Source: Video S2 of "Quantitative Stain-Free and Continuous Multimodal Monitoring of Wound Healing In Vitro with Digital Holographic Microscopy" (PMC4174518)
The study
The authors test whether digital holographic microscopy (DHM), a label-free quantitative phase method, can follow wound closure in cultured human intestinal epithelial Caco-2 cells and measure cell-covered area, layer thickness, volume and dry mass.

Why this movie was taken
It shows the cell layers on both sides of a gap left by removing a culture insert. Left: cells treated with mitomycin c (a cell cycle inhibitor). Right: cells treated with epidermal growth factor (EGF). Both are in one assay and share the same medium during imaging; treatment lasted 24 h before insert removal. No stain is used. Each frame is a false-colour pseudo-3D plot of a DHM phase image (10x objective, 532 nm laser). Relief represents phase contrast, which depends on cell thickness and refractive index; brighter colour appears to mean a higher value, but no colour bar is shown. One hologram every 30 min; printed clock 00:00 to 39:30 h. No scale bar.

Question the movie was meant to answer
How do the extent and height of the cell layer on each side of the gap compare, and do they change over time?

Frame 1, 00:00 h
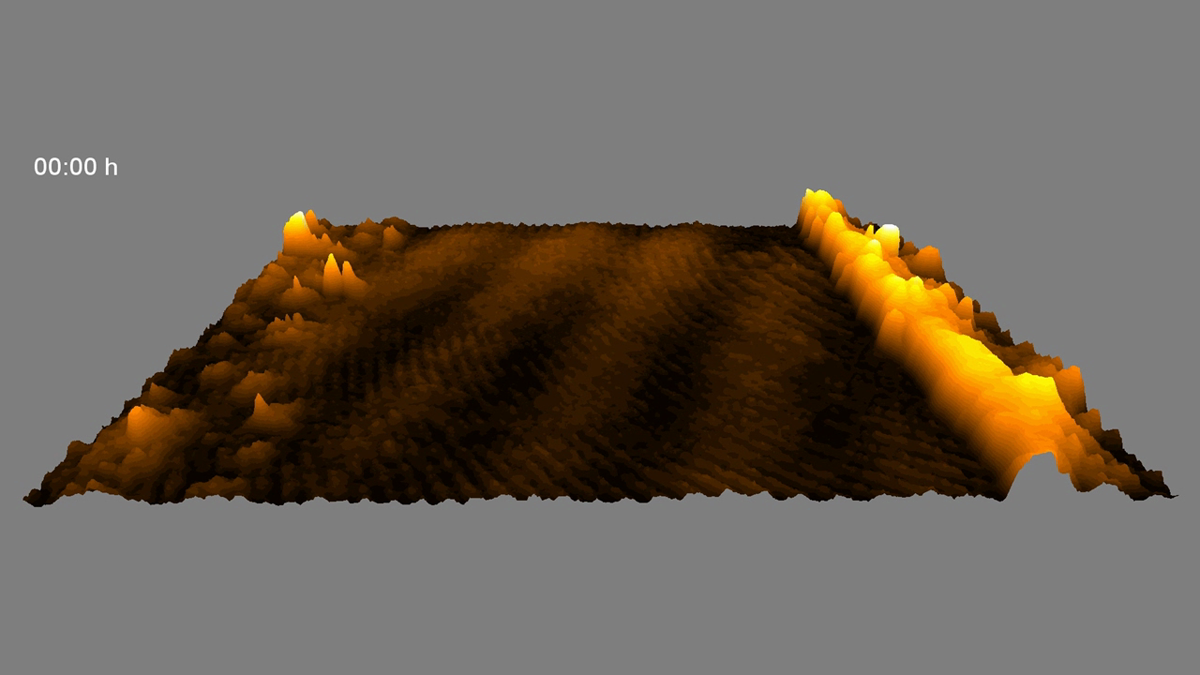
Two sheets of Caco-2 intestinal epithelial cells face each other across a gap that the culture insert kept free of cells. Such cells normally hold together through E-cadherin junctions. At a free edge, they flatten, extend actin-driven lamellipodia and advance collectively, while division behind the front adds cells. The experiment probes both contributions: mitomycin c crosslinks DNA and blocks proliferation, whereas EGF, through its receptor and ERK and PI3K signalling, promotes motility and division. Because the sheets now share medium, differences reflect mainly the 24 h pretreatment.

Closure has not visibly begun, and the gap is bare; its faint ripples are phase background rather than cells. The EGF-treated sheet ends in a continuous, tall ridge that drops steeply to the substrate, so its margin cells are thick, densely packed and not yet spread. They probably piled up against the insert wall, and EGF-driven growth may have added to the crowding. The layer behind them is lower. The mitomycin-treated sheet is low and patchy with a ragged edge, consistent with fewer or flatter cells. Its scattered peaks are probably rounded cells, more likely stressed or loosely attached than mitotic. Phase combines thickness with refractive index, and seeding density could also contribute to this starting asymmetry.

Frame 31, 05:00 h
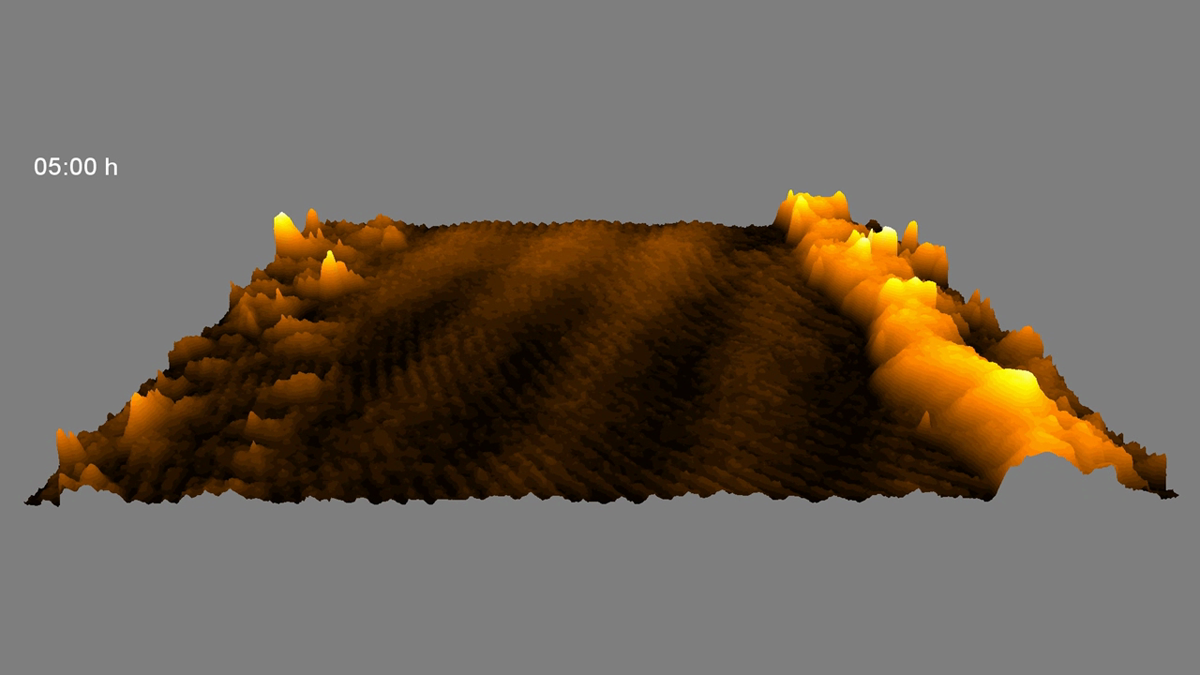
The EGF-treated sheet is relaxing its piled-up margin and starting to spread into the gap. Its smooth ridge lowers and broadens along much of its length, breaking into lobes, while its front advances slightly. The lobes are visible by about 02:30 h, so spreading starts within hours. Losing height while gaining area suggests that crowded cells are redistributing existing material, probably through Rac- and Arp2/3-driven lamellipodia and new integrin adhesions, rather than mainly adding cells. Thin lamellipodia would be hard to resolve here. One margin cell or small cluster stands up as a distinct peak, then sinks back into the layer by 05:00 h; several hours is long for mitotic rounding, so delayed spreading seems likelier.

The mitomycin-treated sheet shifts locally and some of its peaks subside, but its edge hardly advances. Blocked division alone need not explain this, because spreading does not require division; lower density or drug-induced stress may contribute.

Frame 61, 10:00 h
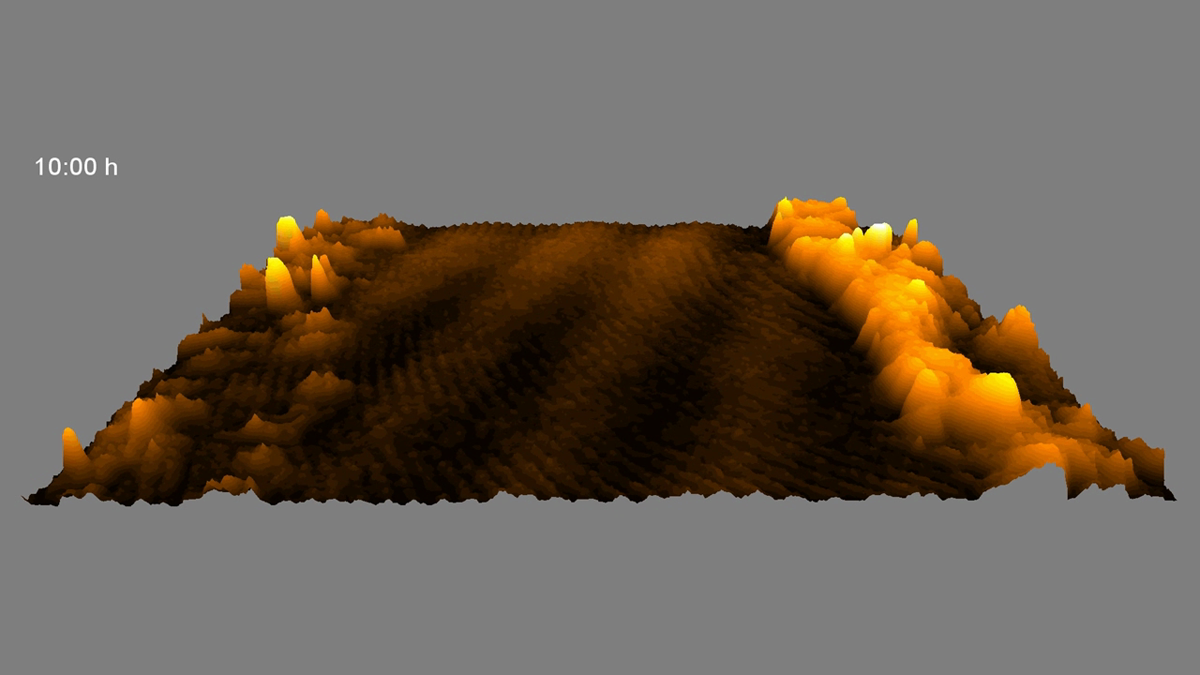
The EGF-treated sheet continues to turn its piled-up margin into a lower, more uneven layer, with little net gain in ground. The smooth bank nearest the viewer thins and breaks into separate domes, mostly after 08:00 h, while the far margin edges slightly into the gap. Crowded cells are probably rearranging and spreading at different rates. One dome rises at the margin between 09:00 and 10:00 h; mitotic rounding, local contraction or a cell left standing as its neighbours flatten could each explain it. Other tall cells last throughout, too long for ordinary mitosis. A mound grows behind the ridge, so height is not simply flowing toward the gap.

The mitomycin-treated sheet is not inert: low mounds along its edge become more distinct and shift slightly gapward, fitting migration without division. Tall peaks present by 06:30 h persist, favouring stressed, rounded cells over mitosis. The gap remains wide open.

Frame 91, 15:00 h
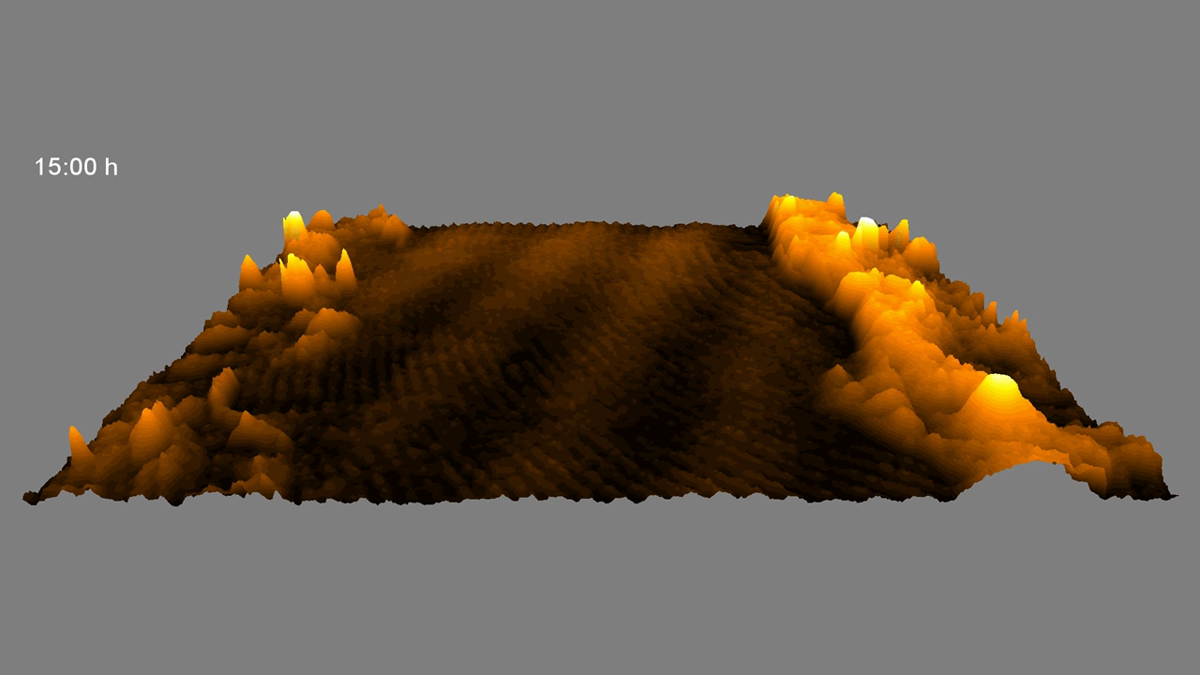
The EGF-treated sheet is now gaining ground, but unevenly: its nearer half pushes a broad, low lobe of cells into the gap while the far margin barely moves. Most of this advance comes between about 10:30 and 12:30 h, then slows. The dome that rose at the margin around 09:00-10:00 h sinks by 11:30 h, just as the front there spreads. Its short life fits mitotic rounding, but no daughter pair is resolved, so a contracted cell or cluster re-spreading is at least as likely. The front probably advances by lamellipodial traction, with cadherin junctions pulling followers along. Behind it, the mound in the rear layer breaks into small peaks and subsides, while a neighbouring tall dome persists, so flattening remains patchy.

The mitomycin-treated sheet loses ground at one point. From about 11:00 h, a cell or small group in the nearer half of its edge stretches into a curved ridge and draws back from the gap, opening a bare bay behind which its front withdraws by roughly a tenth of the field width. It stays linked to the next edge mound by a low strand, so it is probably crawling rearward, or being pulled, along that contact. The mounds on either side hold their place or creep slightly gapward. These cells are motile without shared direction, as expected where junctions do not coordinate them. The central gap remains bare.

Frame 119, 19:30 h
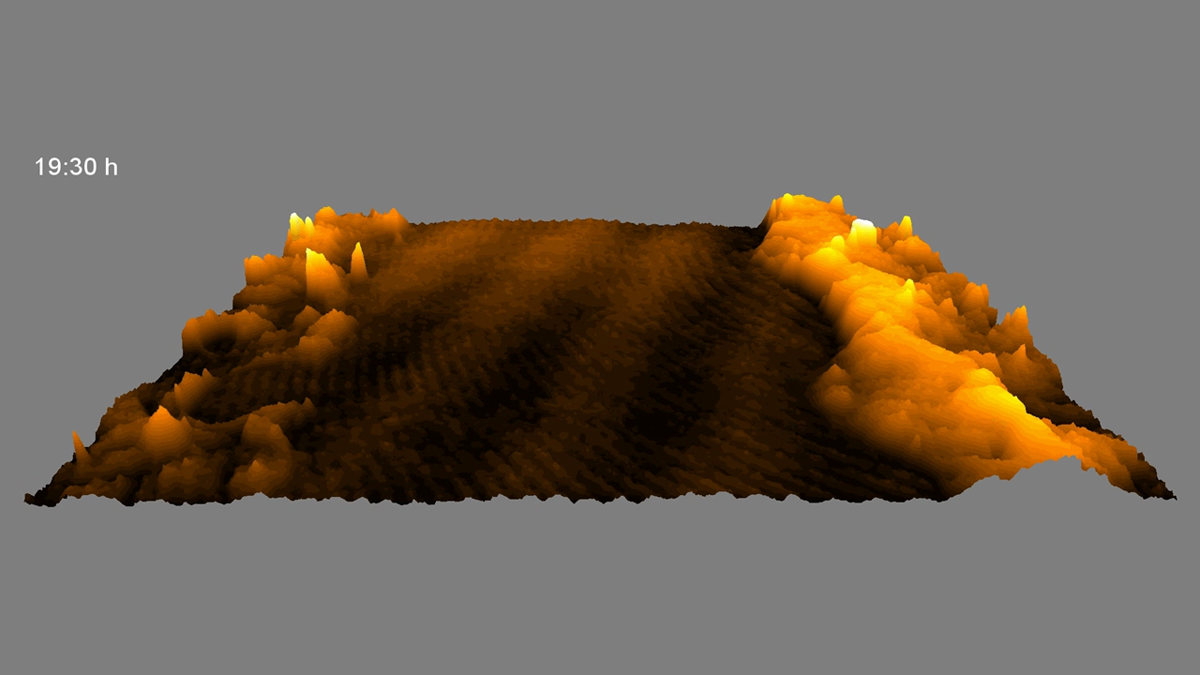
The EGF-treated sheet is now consolidating more than advancing: the separate domes of its nearer lobe, still distinct at 18:00 h, are a smooth bank by 18:30 h that thickens further by 19:30 h, while the front gains only a little ground. The tall dome noted earlier sinks by about 16:00-17:00 h, so that cell or cluster was settling into the layer. Neighbours probably tighten cadherin contacts and share actomyosin tension, which evens out the surface, although merging within one half hour suggests that a phase change contributes. The indentation between the lobe and the far margin partly fills, making the front more continuous. The bank's crest rises as the layer just behind it lowers, suggesting forward cell movement; growth or division could add to this, but neither is resolved.

The mitomycin-treated sheet is loosening behind its edge. The cell or group that withdrew from the margin keeps moving rearward until it meets the tall mass near the outer border at about 18:00-19:30 h, so the bare bay it left widens. Behind the middle edge, cells come to form a ring around a second hollow by 19:00-19:30 h. Cells probably hold on to some neighbours while losing others, and with division blocked no new cells would fill the spaces. Only the nearer edge mound sends a low ridge slightly gapward, from about 18:30 h. The central gap remains bare.

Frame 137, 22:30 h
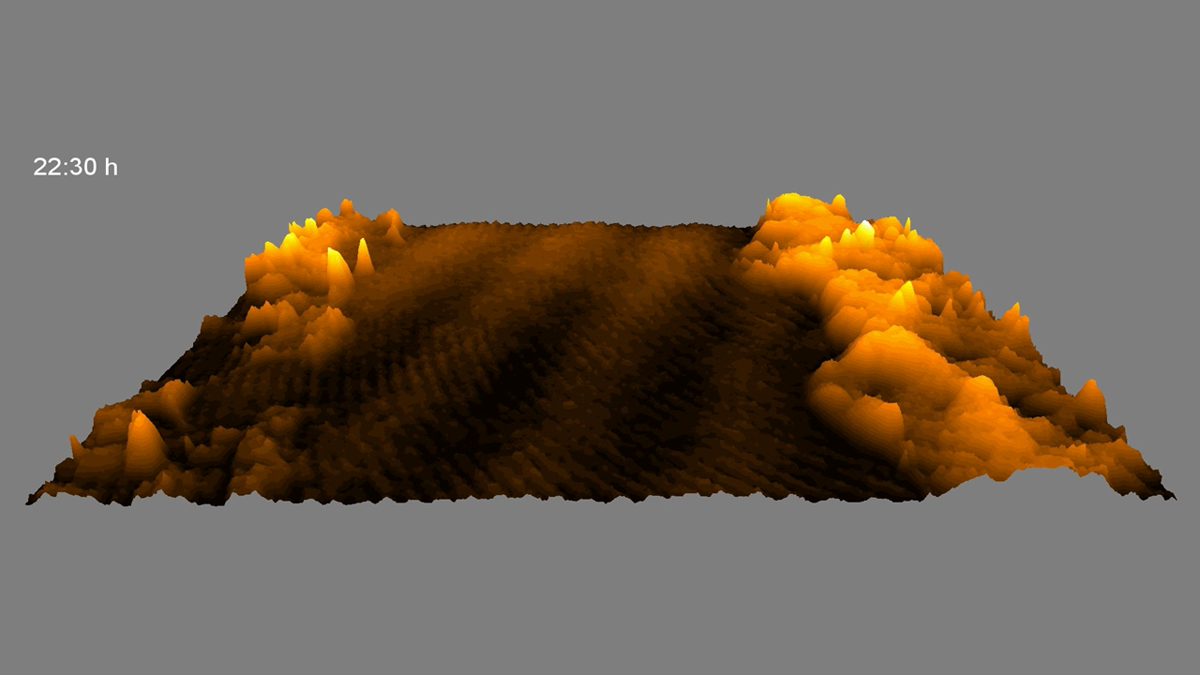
The EGF-treated sheet redistributes its thick margin again, so the smooth bank at 19:30 h was a passing state rather than lasting consolidation. Its tall crest sinks mostly by 20:30 h. From about 21:00 h the lobe's front then thickens into a curved, raised rim around a lower centre, with little further advance. Margin cells may be bunching under actomyosin tension while cells behind them thin and stretch; a local fall in refractive index could also deepen the hollow. The far margin now makes a modest gain: its tall spot subsides after about 21:30 h as a low apron spreads gapward, fitting height traded for area. A new peak grows behind the lobe from about 21:00 h, and mitosis, contraction or crowding could each explain it.

The mitomycin-treated sheet is drawing together into clumps. Its far cells merge their separate peaks into a tall, compact mass, and the ring of cells behind the middle edge breaks up from about 21:00 h as those cells gather toward the edge, leaving largely bare ground between them and the outer border by 22:30 h. Contraction with persistent cell-cell adhesion would explain height gained in the clump and cover lost beside it. At the nearer edge the low ridge that had reached gapward fades, while one cell or cluster behind it becomes taller and narrower, so that advance is not sustained.

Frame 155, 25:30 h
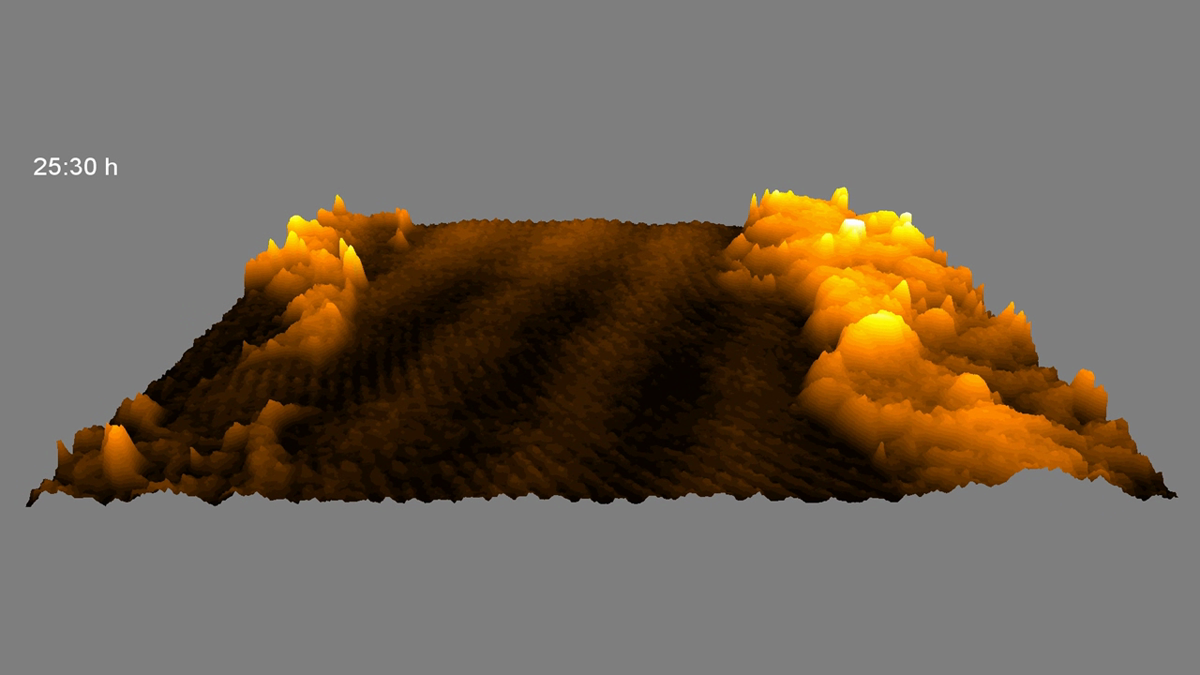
The EGF-treated sheet dismantles the raised rim of its nearer lobe, so that ring was another passing arrangement. The front wall sinks and broadens, mostly after 23:30 h, into a lower slope that fills the hollow, while the rim's far end swells into a smooth, tall dome from about 24:00 h. Margin cells are probably relaxing and spreading in one place while neighbours bunch together in another. The dome is broad and builds over more than an hour, favouring a crowded cluster over one mitotic cell, although division within it cannot be excluded. The front gains ground steadily along its whole length, most in its middle, by about 2% of the field width by 25:00 h. The sheet-wide brightening at 25:30 h is abrupt, so phase drift may exaggerate the final height gain.

The mitomycin-treated sheet splits. Cells behind its middle edge finish gathering into a narrow, taller band at the margin, and by about 24:30-25:30 h a bare lane runs from the old bay to the outer border, separating the far cells and their band from a nearer group. The band's own edge moves little toward the gap, so compaction rather than closure is the likelier result. Two neighbouring far peaks draw together, which fits the same contraction. A low ridge re-forms at the nearer edge from about 24:00 h, and the tall nearer cell or cluster shifts away from the gap, showing motility without directed closure.

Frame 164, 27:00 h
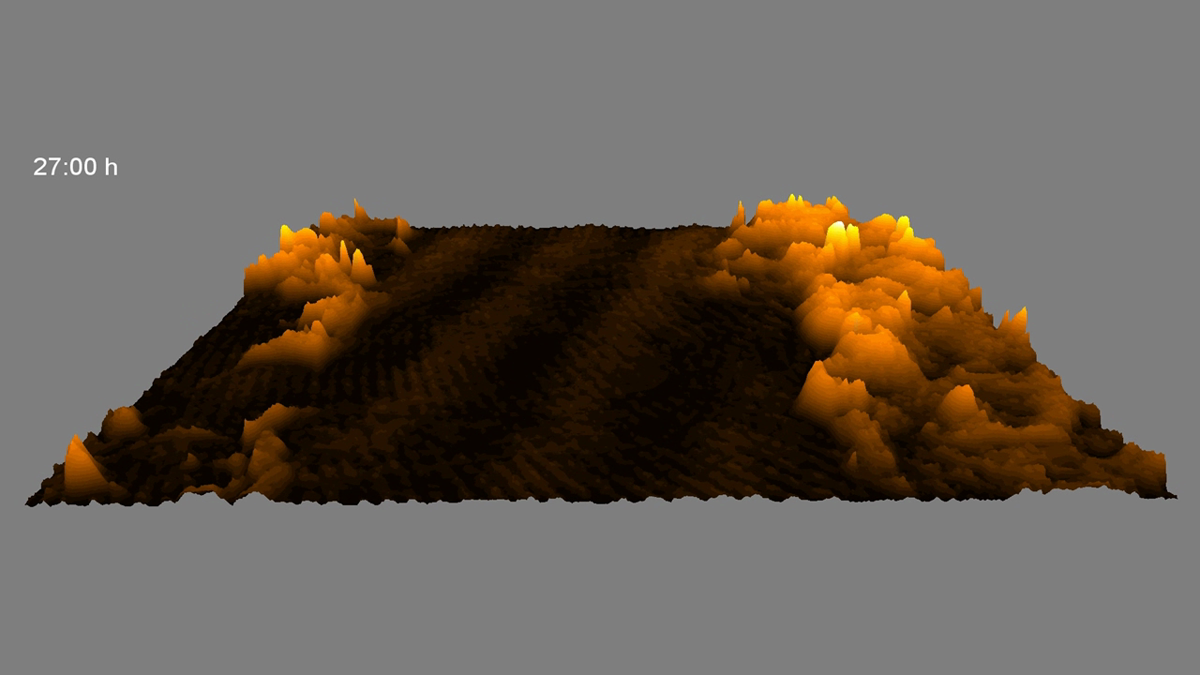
The EGF-treated sheet rearranges its nearer lobe without gaining ground. The smooth dome is already uneven by 26:00 h, when cells at the very edge rise into a separate mound that is still there at 27:00 h, fitting margin cells bunching or contracting rather than spreading. Between 26:30 and 27:00 h, the rest of the lobe appears to collapse, leaving a ridge, a hollow and one isolated peak behind it. So large a loss in half an hour, with no matching advance and with the bare gap also dimming, probably includes a phase offset or unwrapping change. Some earlier swings between smooth bank and hollow rim may therefore have been partly reconstruction effects, not cell flow. Farther back, a broad tall peak gives way to two side by side; division is possible, but a smaller neighbour was already present.

In the mitomycin-treated sheet, the tall nearer cell or cluster moves away from the gap by 26:00 h, then stays put, and the two merged far peaks separate again: motility without net closure.

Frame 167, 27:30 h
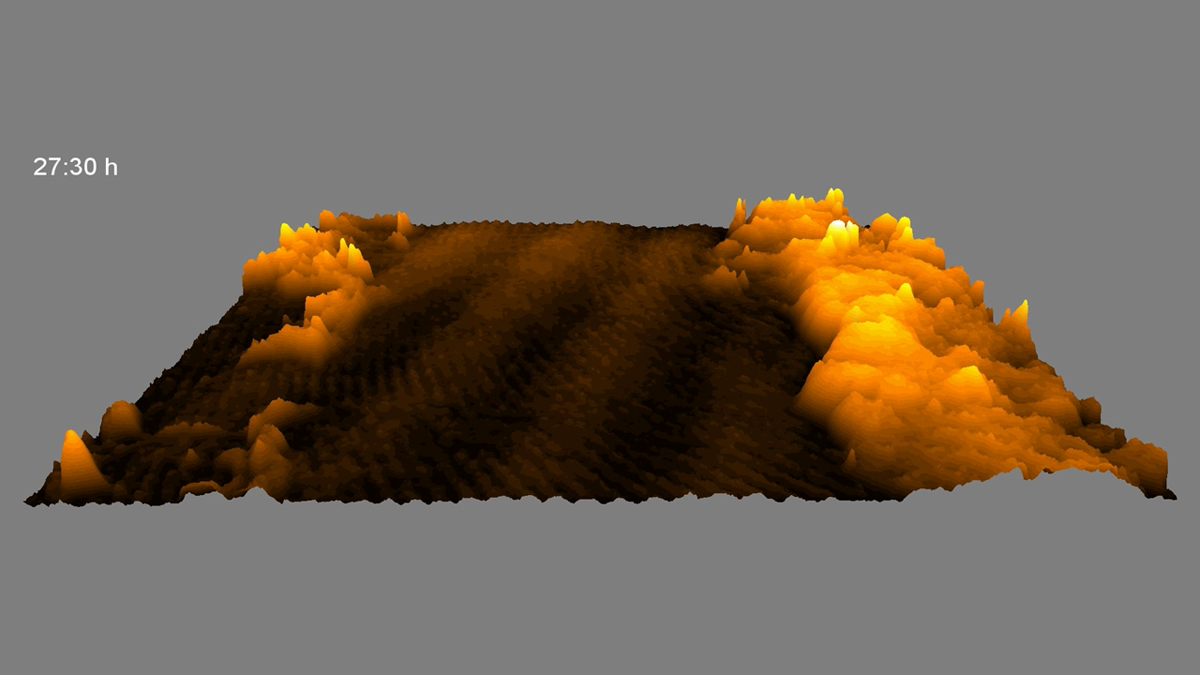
The EGF-treated sheet probably changed little in this half hour. Its nearer lobe seems to regain the height it lost by 27:00 h, as the hollow fills and the edge mound and isolated rear peak join a thick, continuous bank. Cell migration could hardly refill so broad a region this quickly, and growth or division could not add that much mass. The landmark cells keep their places: the paired tall peaks farther back, the rear peak and the small spike near the gap are all still there, and the front gains no clear ground. A phase-unwrapping or offset change is therefore likelier than cell flow, especially as the bare gap also brightens. Such a single-image swing differs from the hollow rim of 21:00-24:00 h, which built and faded over several successive images and can still reflect cell rearrangement. For sheet-wide height, though, front position and persistent peaks are the safer guides.

The mitomycin-treated sheet holds its edge, its separate groups stay divided by bare ground, and its tall nearer cell or cluster stays put. The gap remains open.

